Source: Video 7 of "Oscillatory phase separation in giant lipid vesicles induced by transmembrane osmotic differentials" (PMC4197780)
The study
The authors make giant unilamellar vesicles (closed synthetic lipid compartments, about 5–50 µm across, no cells or proteins) from lipid mixtures that can separate into liquid-ordered and liquid-disordered phases. They load them with solute, dilute them in water and film how they respond to the osmotic difference.

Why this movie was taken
It gives an equatorial view, so the membrane appears as a ring. The vesicles are POPC:sphingomyelin:cholesterol (1:1:1), contain 50 vol% glycerol and are diluted in MilliQ water at 25 °C. The only label is 0.5 mol% Rho-DPPE, a membrane dye that prefers the liquid-disordered phase, shown in false-colour green; the solute is not labelled. Wide-field fluorescence, single panel. The printed clock runs from 00:00 to 02:14, read here as min:s, over 264 frames, so about 0.5 s per frame. Time since dilution is not stated. Scale bar 10 µm.

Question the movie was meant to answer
In a hypotonic bath, how do a vesicle's membrane outline, its size and the distribution of dye along its membrane behave over time, and are they related in time?

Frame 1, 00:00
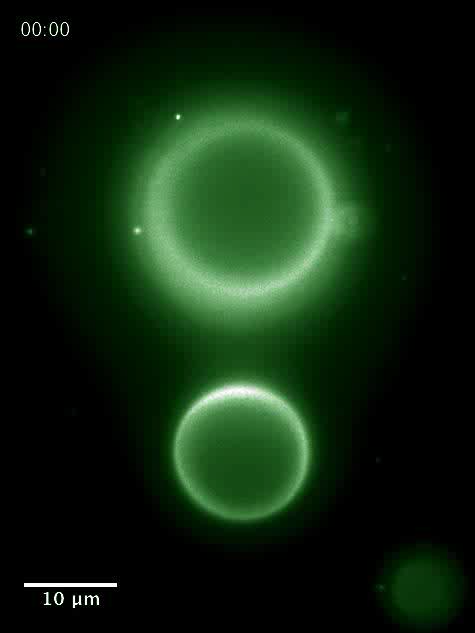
These giant vesicles are closed lipid bilayers with no cytoskeleton, pumps or channels, so any response to the bath has to come from membrane physics. Water crosses the bilayer much faster than glycerol does, so a vesicle holding 50 vol% glycerol (roughly 7 M) in nearly pure water should take up water and swell. A bilayer stretches only a few percent in area before it ruptures. In other vesicle work, tension is relieved by a brief pore that leaks solute and then reseals. POPC, sphingomyelin and cholesterol can also separate into ordered and disordered phases, so the experiment asks whether membrane tension and lipid organisation change together. Rho-DPPE reports the disordered phase; dim, dye-poor stretches would suggest ordered domains.

At the start, the in-focus vesicle, about 14–15 µm across, has a smooth, circular outline with no visible undulations. That fits a membrane already pulled taut, though one frame cannot measure tension. Its dye forms an unbroken ring without sharply bounded dark gaps, so no micrometre-scale domains are resolved. The brighter arc facing its neighbour could be a disordered-rich region, but stray light from that vesicle or slight tilt probably contributes. The neighbour, about 20 µm across, and a smaller vesicle lie out of focus, so their lipid organisation cannot be judged.

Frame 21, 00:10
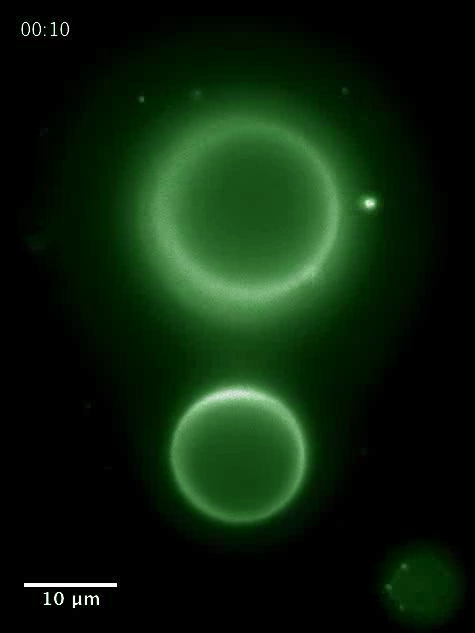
The in-focus vesicle stays smooth and round, with no measurable diameter change (within about 1%), so no large swelling, lysis or shrinkage is visible over these 10 s. This does not rule out slow water uptake: a bilayer near its few-percent area limit gains only about 0.2–0.3 µm in diameter, which is barely resolvable here. With typical bilayer water permeabilities, though, the full 7 M difference mentioned earlier should swell a vesicle this size visibly within seconds. The remaining difference is therefore probably much smaller, perhaps because glycerol leaked out before filming.

The first membrane to change is that of the small vesicle. Its blurred disc is even at the start, then gains a few faint Rho-DPPE-rich spots near its rim from about 00:05, clearer by 00:07–00:10. It is probably beginning to separate disordered from ordered lipid, although its defocus and a particle passing its edge leave that uncertain.

The in-focus vesicle and the larger neighbour keep continuous, unbeaded rings. The brighter arc keeps facing the neighbour, which supports stray light as a contributor, though real enrichment isn't excluded. The membranes dim slightly, probably through bleaching or focus drift. The bright body beside the neighbour is probably a small vesicle or aggregate coming into focus.

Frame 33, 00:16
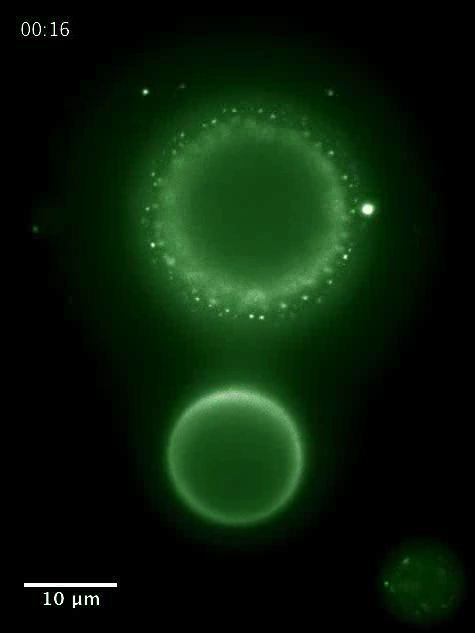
The larger neighbouring vesicle is reorganising its membrane: faint Rho-DPPE-rich puncta appear around its rim at about 00:12, then become brighter and more distinct until 00:16, when the band inside them is also mottled. The likeliest explanation is separation of the mixed bilayer into many small disordered and ordered domains, which then coarsen by colliding and merging, although no individual merger can be followed. Rising tension during osmotic swelling could be the trigger; in other membranes osmotic tension raises the temperature at which lipids demix (PMC10223986). Here its diameter does not measurably change and tension is not measured. Small dye-rich buds are an alternative, since puncta just outside a defocused rim cannot be placed securely on the membrane.

The small vesicle's rim spots persist and brighten at about 00:11–00:12, which supports demixing there that began several seconds before its larger neighbour's. The in-focus vesicle keeps its size, round outline and continuous ring. Three vesicles in the same bath at different stages suggest that each vesicle's own tension or composition sets the timing, rather than a bath-wide change. The bright body beside the neighbour blurs and sharpens again, consistent with a particle drifting through focus.

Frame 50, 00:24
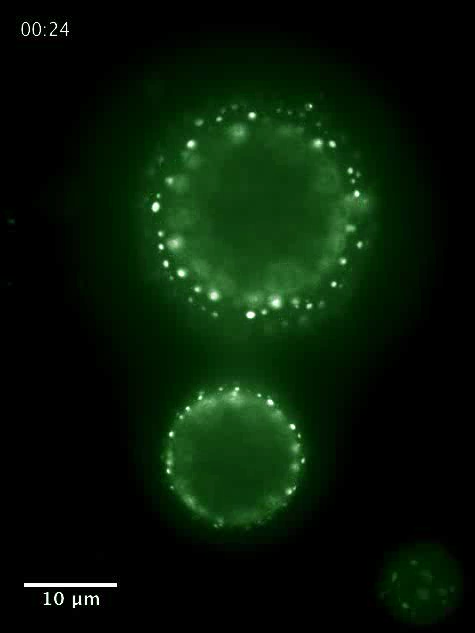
The in-focus vesicle now separates its lipids too. Its Rho-DPPE ring stays nearly even until about 00:19, becomes finely beaded by 00:20, and by 00:24 bright puncta alternate with dimmer stretches. Dye is probably collecting in small disordered domains as ordered, dye-poor membrane forms between them. These puncta follow the membrane outline, favouring domains over free particles, but their brightness and slight protrusion could mean that some bulge or bud.

In the neighbour, separation is further along: many fine puncta give way to fewer, larger, brighter ones, with hazy patches within the rim. This supports coarsening, probably by diffusion, collision and merging to shorten costly domain boundaries.

Correcting the last note, the vesicles share one response, offset by roughly 7 s, so a common driver with vesicle-specific timing fits better. Swelling-generated tension remains plausible, but diameters show no resolvable change and light-induced lipid oxidation is an alternative; a return to uniform membrane would argue against it.

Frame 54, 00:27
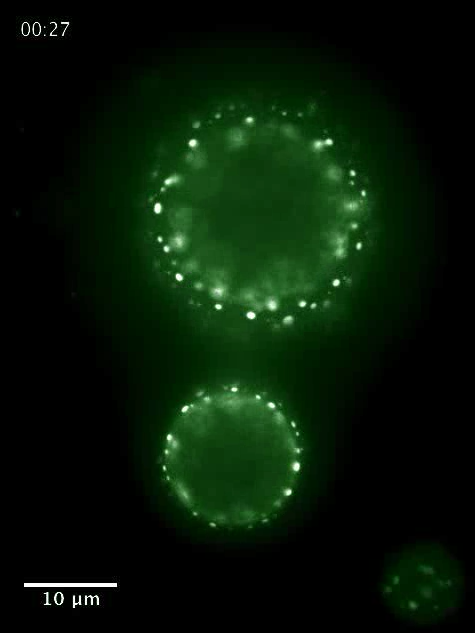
The vesicles have stopped forming new fine domains and are now coarsening them. In the in-focus vesicle, the fine beading gives way to fewer, larger, brighter Rho-DPPE puncta with dimmer rim between them, as expected if disordered domains diffuse within the bilayer, collide and fuse to shorten their boundaries.

The neighbour now offers more direct evidence. At its rim facing the in-focus vesicle, two adjacent puncta draw together between about 00:26 and 00:27 and are replaced by one larger spot, probably a merger, though overlap at different heights could look similar. Fusion into compact shapes would mean both phases remain fluid. Other close pairs stay distinct, perhaps because they bulge and resist contact, as in other vesicle work, or lie at different depths.

The small out-of-focus vesicle also carries shifting dye-rich patches, strengthening the case for a common driver. The in-focus vesicle remains circular with no resolvable diameter change, and no remixing has occurred, so tension and photo-oxidation remain unseparated.

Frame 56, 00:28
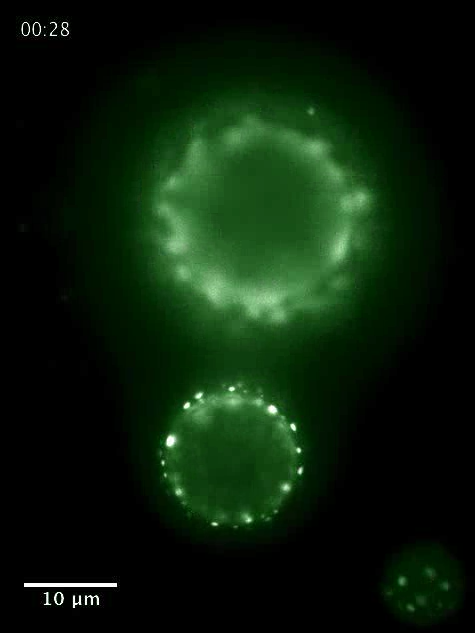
The larger vesicle abruptly begins to remix its lipids. Within about 0.5 s its compact Rho-DPPE puncta give way to a cloudy, uneven band, which smooths further by 00:28. Once demixing is no longer favoured, lipid diffusion of a few µm²/s could erase micrometre-scale domains this fast. The other two vesicles keep distinct domains, so a field-wide focus shift or bath change cannot explain it, although this vesicle moving in depth could add blur.

The likeliest trigger is a sudden loss of tension: in other swollen vesicles, a brief pore vents solution and then reseals. Here no pore is visible, but in that same half second the whole pattern of dye patches draws inward by about 2% in diameter, several times its usual frame-to-frame variation. If real in depth, that is a loss of about 7% of the volume, though smearing of the patches may contribute. Reversal weakens irreversible photo-oxidation as the sole cause and favours tension controlling phase separation.

The in-focus vesicle keeps coarsening, with some puncta growing larger and brighter, and the small vesicle's patches become rounder. Each vesicle therefore appears to release on its own schedule.

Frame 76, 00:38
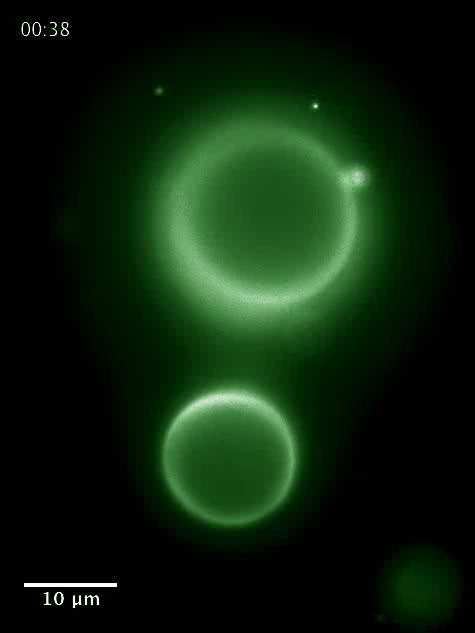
The in-focus vesicle has now relaxed and remixed its lipids. Its Rho-DPPE puncta persist until about 00:32, then within about half a second collapse into a few smears where the largest domains sat. These fade by 00:36 to a smooth ring, as expected if phase separation stops abruptly and the largest dye pools take longest to diffuse away.

The vesicle also shrinks slightly as it remixes. Its smooth ring at 00:34–00:37 is about 1% narrower than its smooth ring just before demixing (about 14.9 against 15.1 µm at the outer edge); it looks 3–4% narrower than the beaded outline, but loss of protruding puncta explains part of that. Shrinkage and remixing together fit a transient pore that vents pressurised solution and releases tension. No pore is visible.

The small vesicle loses its patches between 00:29 and 00:30, and the larger one is uniform by about 00:31, so release is staggered. Remixing in all three strengthens the tension explanation over irreversible oxidation. The smooth outlines afterwards suggest that each membrane has resealed, so residual glycerol could drive renewed swelling.

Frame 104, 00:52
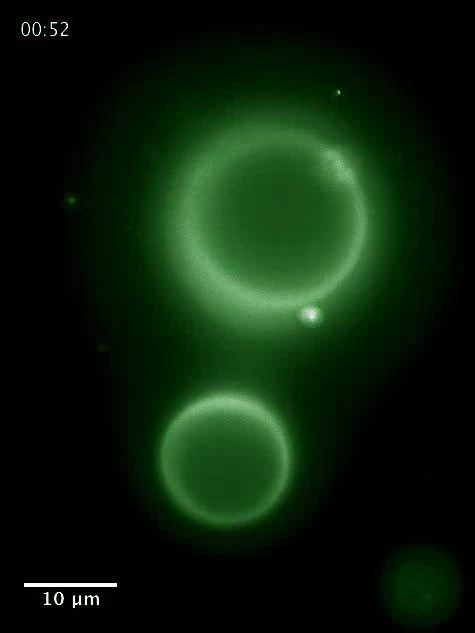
All three vesicles appear to be in a quiet interval between responses, with their lipids still mixed. In the in-focus vesicle, Rho-DPPE remains a continuous, unbeaded ring throughout these 14 s, and the larger vesicle shows no return of the widespread puncta. If a pore has resealed, osmosis would now be refilling each vesicle and taking up slack, with tension still too low to favour visible domains. Continued illumination without demixing also argues mildly against accumulating photo-oxidation as the main driver.

Swelling is not yet visible. The in-focus vesicle even looks about 2% narrower, but its ring also softens slightly, so focal drift off the equator is as likely as slow leakage. It stays round without resolvable undulations, so any spare area must be small.

The bright bodies at the larger vesicle's rim brighten, blur and shift independently, which fits particles or small vesicles drifting in depth better than new domains. If glycerol still drives water inward, fine beading should return.

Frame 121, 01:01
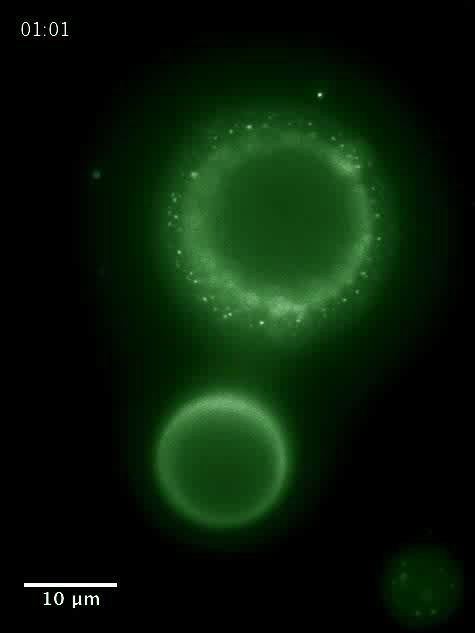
The larger vesicle has begun a second round of phase separation, as expected if its membrane resealed and leftover glycerol kept drawing in water until tension rose again. Its rim stays nearly even until about 00:57. Faint Rho-DPPE-rich puncta appear around 00:58, then brighten and spread around the rim by 01:01 as the band inside turns mottled, repeating the onset seen near 00:12. The roughly 46 s between onsets would be the time needed to regain the lost volume and area strain, although neither tension nor swelling of its blurred outline can be measured. A return to demixing after full remixing is hard to explain by cumulative photo-oxidation alone.

The small vesicle also regains puncta, first seen at about 00:52 and clearer by 00:58, so it again separates before its larger neighbour, as it did at the start. The in-focus vesicle stays unbeaded; its apparent widening of about 1% could be refilling or defocus. Having separated and relaxed later than its larger neighbour, it would probably demix next.

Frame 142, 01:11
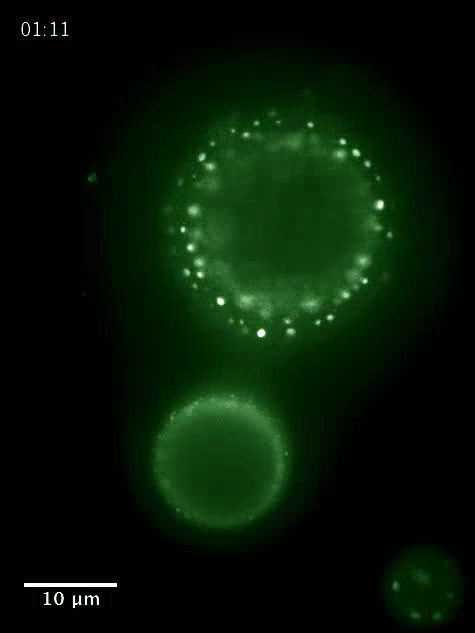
The in-focus vesicle now enters its second phase separation, as predicted. Its Rho-DPPE ring is smooth through about 01:08, shows the first faint beads near 01:10 and is finely beaded by 01:11, roughly 50 s after its first onset. Its diameter shows no resolvable change since 01:01, so refilling just before this onset is inferred rather than seen; a fraction of a percent in diameter may be enough to raise tension.

The larger vesicle is coarsening again. Its fine puncta become fewer, larger and brighter, while the band inside breaks into separate patches and dims between them, consistent with disordered lipid gathering into merging domains. The small vesicle's puncta likewise consolidate into a few spots.

From remixing to renewed demixing takes about 22 s in the small vesicle, 30 s in the largest and 37 s in the in-focus one. Size alone therefore doesn't set the pace; volume lost, remaining glycerol and membrane composition probably matter too. Neither separated state has visibly released yet.

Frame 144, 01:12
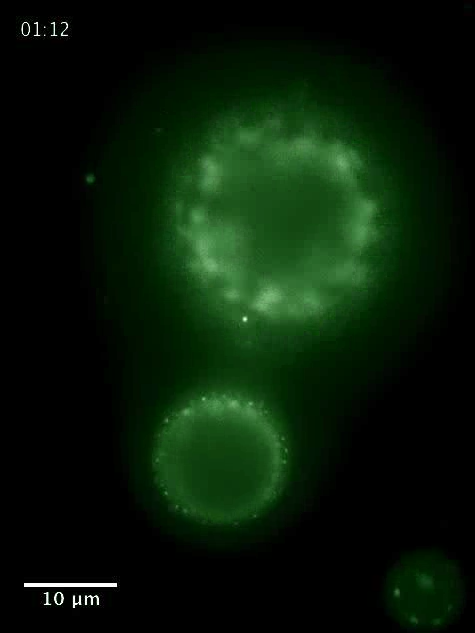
The larger vesicle ruptures, vents and begins remixing its lipids. At about 01:12 a sharply edged, dye-free opening some 7–8 µm wide interrupts its rim on the side facing the in-focus vesicle, absent half a second earlier and gone half a second later. A large ordered domain could not plausibly grow and vanish that fast, so this is best read as the transient pore inferred from the earlier releases. Swelling tension probably pulls it open; once solution escapes and tension falls, the energetic cost of its exposed edge would draw it shut.

Rho-DPPE puncta are already blurring while the pore is open, then become a cloudy band, linking rupture and remixing to within about 0.5 s. The dye pattern also draws inward by roughly 4% in diameter across the opening and closing of the pore, well above its usual frame-to-frame variation. That would be about a tenth of the volume and more than at the release near 00:28, although blurring of the patches makes the figure approximate. Release recurs about 44 s after the last. The in-focus vesicle's beading sharpens and the small vesicle keeps its puncta, so the trigger is local.

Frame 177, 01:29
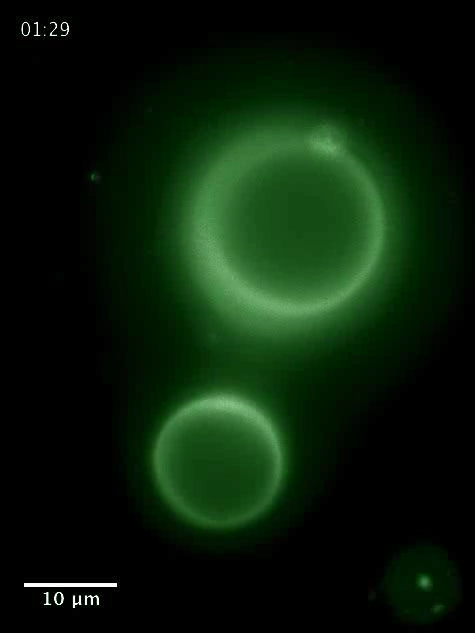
The in-focus vesicle completes a second cycle of demixing, coarsening and release. Its fine beads merge into fewer, much brighter Rho-DPPE puncta by 01:21, leaving dim, dye-poor membrane between them. By 01:24 the puncta have smeared along the outline, and by 01:26 dye again fills an even ring, so it has spread back through the membrane rather than been shed with the domains. No pore is seen, but the vesicle contracts by about 1–2% in diameter, some of it in the half second before the puncta smear, and its smooth ring afterwards is narrower than the equally blurred ring before demixing. Venting is the likeliest cause.

The larger vesicle is smooth by about 01:17, as expected if its opening resealed. The crest of its rim lies about 3% inside its earlier position until about 01:20 and returns by 01:24, perhaps rapid refilling after a large loss, although the outer edge of its glow does not follow.

The small vesicle has not released. Its dye-rich domains continue to merge into one large and one or two smaller spots, so this time it holds its separated state while the in-focus vesicle releases first, reversing their earlier order. Each vesicle therefore runs its own swell-and-burst clock: the in-focus one repeats after about 51 s, having again stayed demixed for about 13 s.

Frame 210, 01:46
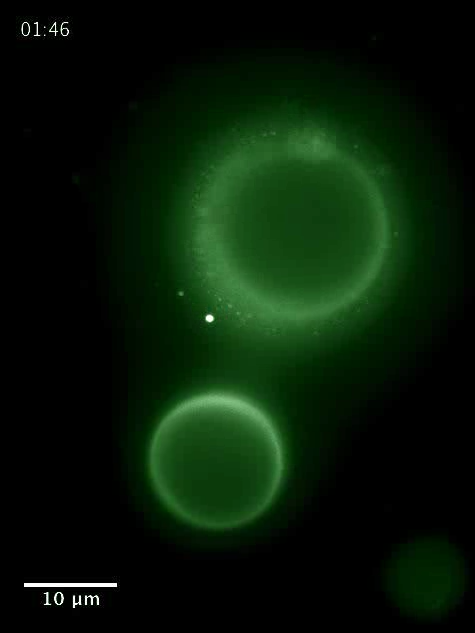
The larger vesicle enters a third round of phase separation. Its rim stays even through about 01:40, shows faint graininess near 01:44 and carries many fine Rho-DPPE-rich puncta by 01:46. Onsets now fall near 00:12, 00:58 and 01:44, so its cycle has not measurably slowed, contrary to what I expected. Each pulse probably vents only a small share of the glycerol, leaving a similar driving force. The very bright spot beside this vesicle sharpens before the beading, so it is probably a separate particle.

The small vesicle finally releases. Its domains have merged into two large, bright spots that stay compact until about 01:38; within about 0.5 s they lose their edges and run together into one streak, which fades into an even membrane by about 01:43. Abrupt smearing followed by gradual fading matches remixing in the other vesicles better than focal drift. It stayed demixed for about 47 s, against about 24 s in its first round, so it carried tension much longer before yielding.

The in-focus vesicle remains unbeaded and its outer edge looks about 2% wider than at 01:29, the clearest sign yet of refilling, though its ring also sharpens, so focus may contribute. It should demix next, near 02:00.

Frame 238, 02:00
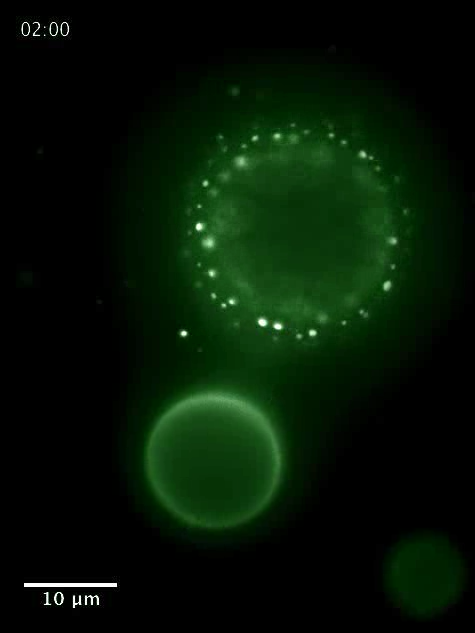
The larger vesicle is coarsening its third set of domains. Fine Rho-DPPE puncta brighten around the rim until about 01:53, then become fewer and larger by 02:00 as the membrane between them dims, so disordered lipid is probably pooling into compact domains. At 01:56 one dye-rich streak at the rim is replaced by a rounded spot within 2 s, suggesting fused domains pulled round by line tension, though fast motion could also smear a domain. Two bright puncta facing the in-focus vesicle sit close for about 4 s without merging, as expected if bulging domains repel.

The larger vesicle burst at 00:28 and 01:12 but has not released by 02:00, at least 48 s later rather than 44 s. This qualifies my last note: modest slowing, as expected from glycerol loss, may now be emerging.

The in-focus vesicle remains smooth and mixed while its outer edge widens by about another 1%, from roughly 15.1 to 15.2 µm. Its sharpness now stays steady, so this is better evidence of slow water entry than the earlier widening. It has waited about 50 s since its last onset, so demixing is due. The small vesicle shows no renewed puncta, though defocus could hide them.

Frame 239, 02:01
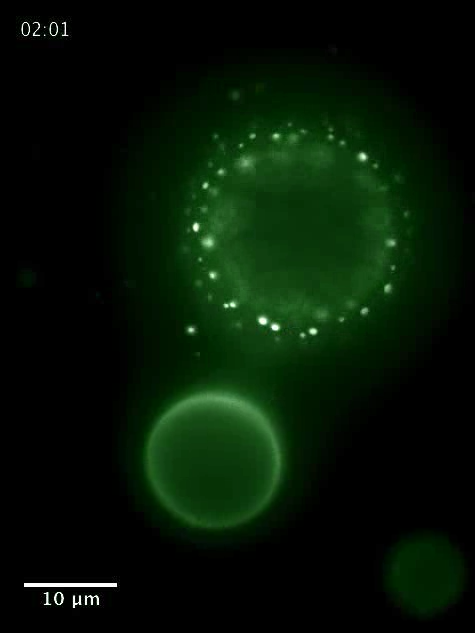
The larger vesicle is still under its third round of demixing, and its disordered domains keep merging. On the rim away from the in-focus vesicle, a close pair of small Rho-DPPE puncta is replaced by one larger spot. Elsewhere a small punctum disappears beside a bigger one that brightens. Both are probably fusions, driven by line tension shortening the domain boundaries, although movement in depth could hide a punctum.

The bright pair facing the in-focus vesicle moves from about 1.9 to 1.5 µm apart yet stays separate. Domains can therefore approach closely without fusing; repulsion between bulges remains plausible, but this second adds no proof of it. The bright spot outside the rim shifts by nearly 1 µm while nearby domains move less, supporting a separate particle.

No pore or remixing appears, so tension is probably still held, now about 49 s after the last burst. The in-focus vesicle remains smooth, mixed and unchanged in size.

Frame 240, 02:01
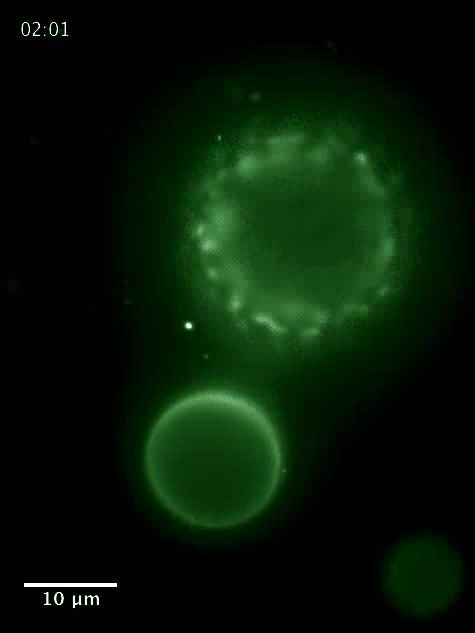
The larger vesicle releases for the third time and begins remixing its lipids. Within about 0.5 s its compact Rho-DPPE puncta lose their sharp edges and spread into uneven patches along the rim, as dye-rich disordered lipid probably diffuses into the surrounding membrane. The bright pair that had stayed apart becomes one irregular, elongated streak. Fluid domains under strong line tension would round up instead, so the boundary cost has probably collapsed, along with any bulging that kept them separate.

The particle outside the rim sharpens and the in-focus vesicle's ring stays crisp, so a field-wide focus shift is not the cause. No sharply edged pore appears, but the dye pattern draws inward by about 1.5–2% in diameter in the same half second, more than its usual frame-to-frame variation. With the opening seen at 01:12, this makes venting the likeliest trigger; the pore may have closed between frames or opened out of plane, and smearing patches may exaggerate the contraction.

Releases now fall at 00:28, 01:12 and 02:01, intervals of 44 and 49 s, consistent with modest slowing as glycerol is lost, though two intervals are weak evidence. The in-focus vesicle remains mixed and unchanged in size.

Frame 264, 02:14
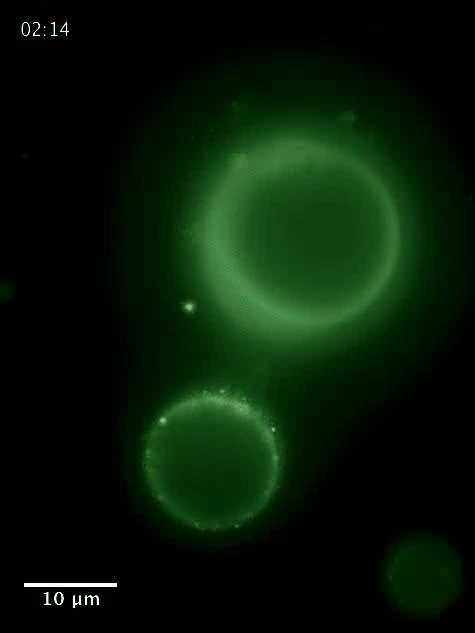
The two main vesicles are in opposite phases of the same cycle: the larger relaxes while the in-focus one begins its third demixing. The larger vesicle's dye-rich patches have spread into a cloudy band by 02:03 and a nearly even one by 02:05, so its lipids remix within a few seconds, as after its earlier bursts. A few compact spots outlast the domains beside its rim, probably particles, though pinched-off buds are possible.

The in-focus vesicle stays mixed through about 02:08, shows faint Rho-DPPE beads near 02:10 and has bright puncta around its outline by 02:14. Its onsets near 00:20, 01:10 and 02:10 are about 50 and then 60 s apart, so my predicted 02:00 was too early. That lengthening, with the larger vesicle's, fits a weakening osmotic drive as glycerol leaks away, though there are few cycles. No diameter change is resolved, so rising tension remains inferred. The small vesicle is too blurred to judge.

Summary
Each vesicle probably works as a small relaxation oscillator. Leftover glycerol draws in water and stretches the closed bilayer. The tense membrane separates into disordered domains, rich in Rho-DPPE, and dye-poor ordered membrane; a pore then vents solution, the membrane reseals and its lipids remix. Other vesicle work describes tension-promoted demixing and swell-burst cycles (PMC10859933).

The larger vesicle demixes near 00:12, 00:58 and 01:44, coarsens its domains for about 15 s, and releases at 00:28, 01:12 and 02:01. The in-focus vesicle demixes near 00:20, 01:10 and 02:10, and remixes near 00:32 and 01:24. The small vesicle, though blurred, demixes first, near 00:05 and 00:52, and remixes near 00:29 and 01:39.

A dye-free opening in the larger vesicle's rim at 01:12 is the only pore caught. Because each vesicle keeps its own schedule, even changing order between rounds, and repeatedly returns to a uniform membrane, a bath-wide change or cumulative photo-oxidation is an unlikely driver. Tension, water entry and glycerol loss are inferred; none is measured.

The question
The movie largely answers it. Dye distribution is clear: in the in-focus vesicle it cycles between an even ring (00:00, 01:01, 01:46) and puncta (00:27, 02:14). The outline stays round, with no resolved undulations. Size changes are small but tied to these states. At each release of the larger vesicle the dye pattern contracts within about a second, by roughly 2, 4 and 1.5–2% in diameter. The in-focus vesicle ends about 1% narrower at 00:32 and 1–2% narrower at 01:24. Between releases its outer edge creeps outward, from about 14.6 µm at 01:25 to 15.1 µm at 01:46 and 15.2 µm at 02:00; focus contributes to the earlier part. At 01:12 pore, contraction and remixing coincide within about 1 s. Domains thus appear late in refilling and vanish at release, a sawtooth whose fall is seen better than its rise.

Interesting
1. Size does not set the pace. From remixing to the next demixing takes about 22 s in the small vesicle, 30–32 s in the largest and 37–45 s in the in-focus one, although with equal glycerol and permeability the largest should refill slowest. Remaining glycerol, vented volume or composition may matter. The difference is fairly clear, its cause unknown. Test: time many vesicles of known size and glycerol content.

2. The small vesicle holds its domains for about 24 s in its first round but 47 s in its second, merging them into two large ones. The separated state therefore does not trigger bursting at a fixed delay; rupture may be chance-driven, or slower filling may delay it. Confidence is moderate, because this vesicle is out of focus. Test: record hold times over many cycles in focus.

3. The 01:12 pore is wide, about 7–8 µm, yet lasts no more than about 1 s, and its release has the largest contraction. Viscous glycerol solution may slow leak-out and let it grow. Confidence is moderate, from one frame. Test: high-speed imaging with encapsulated dye at several viscosities.

4. Neighbouring domains can stay about 1.5–2 µm apart without merging, then form one streak when the vesicle releases at 02:01. They may bulge and repel until boundary tension collapses. Confidence is low, because depth is unresolved. Test: confocal tracking of domain pairs while a micropipette controls tension.

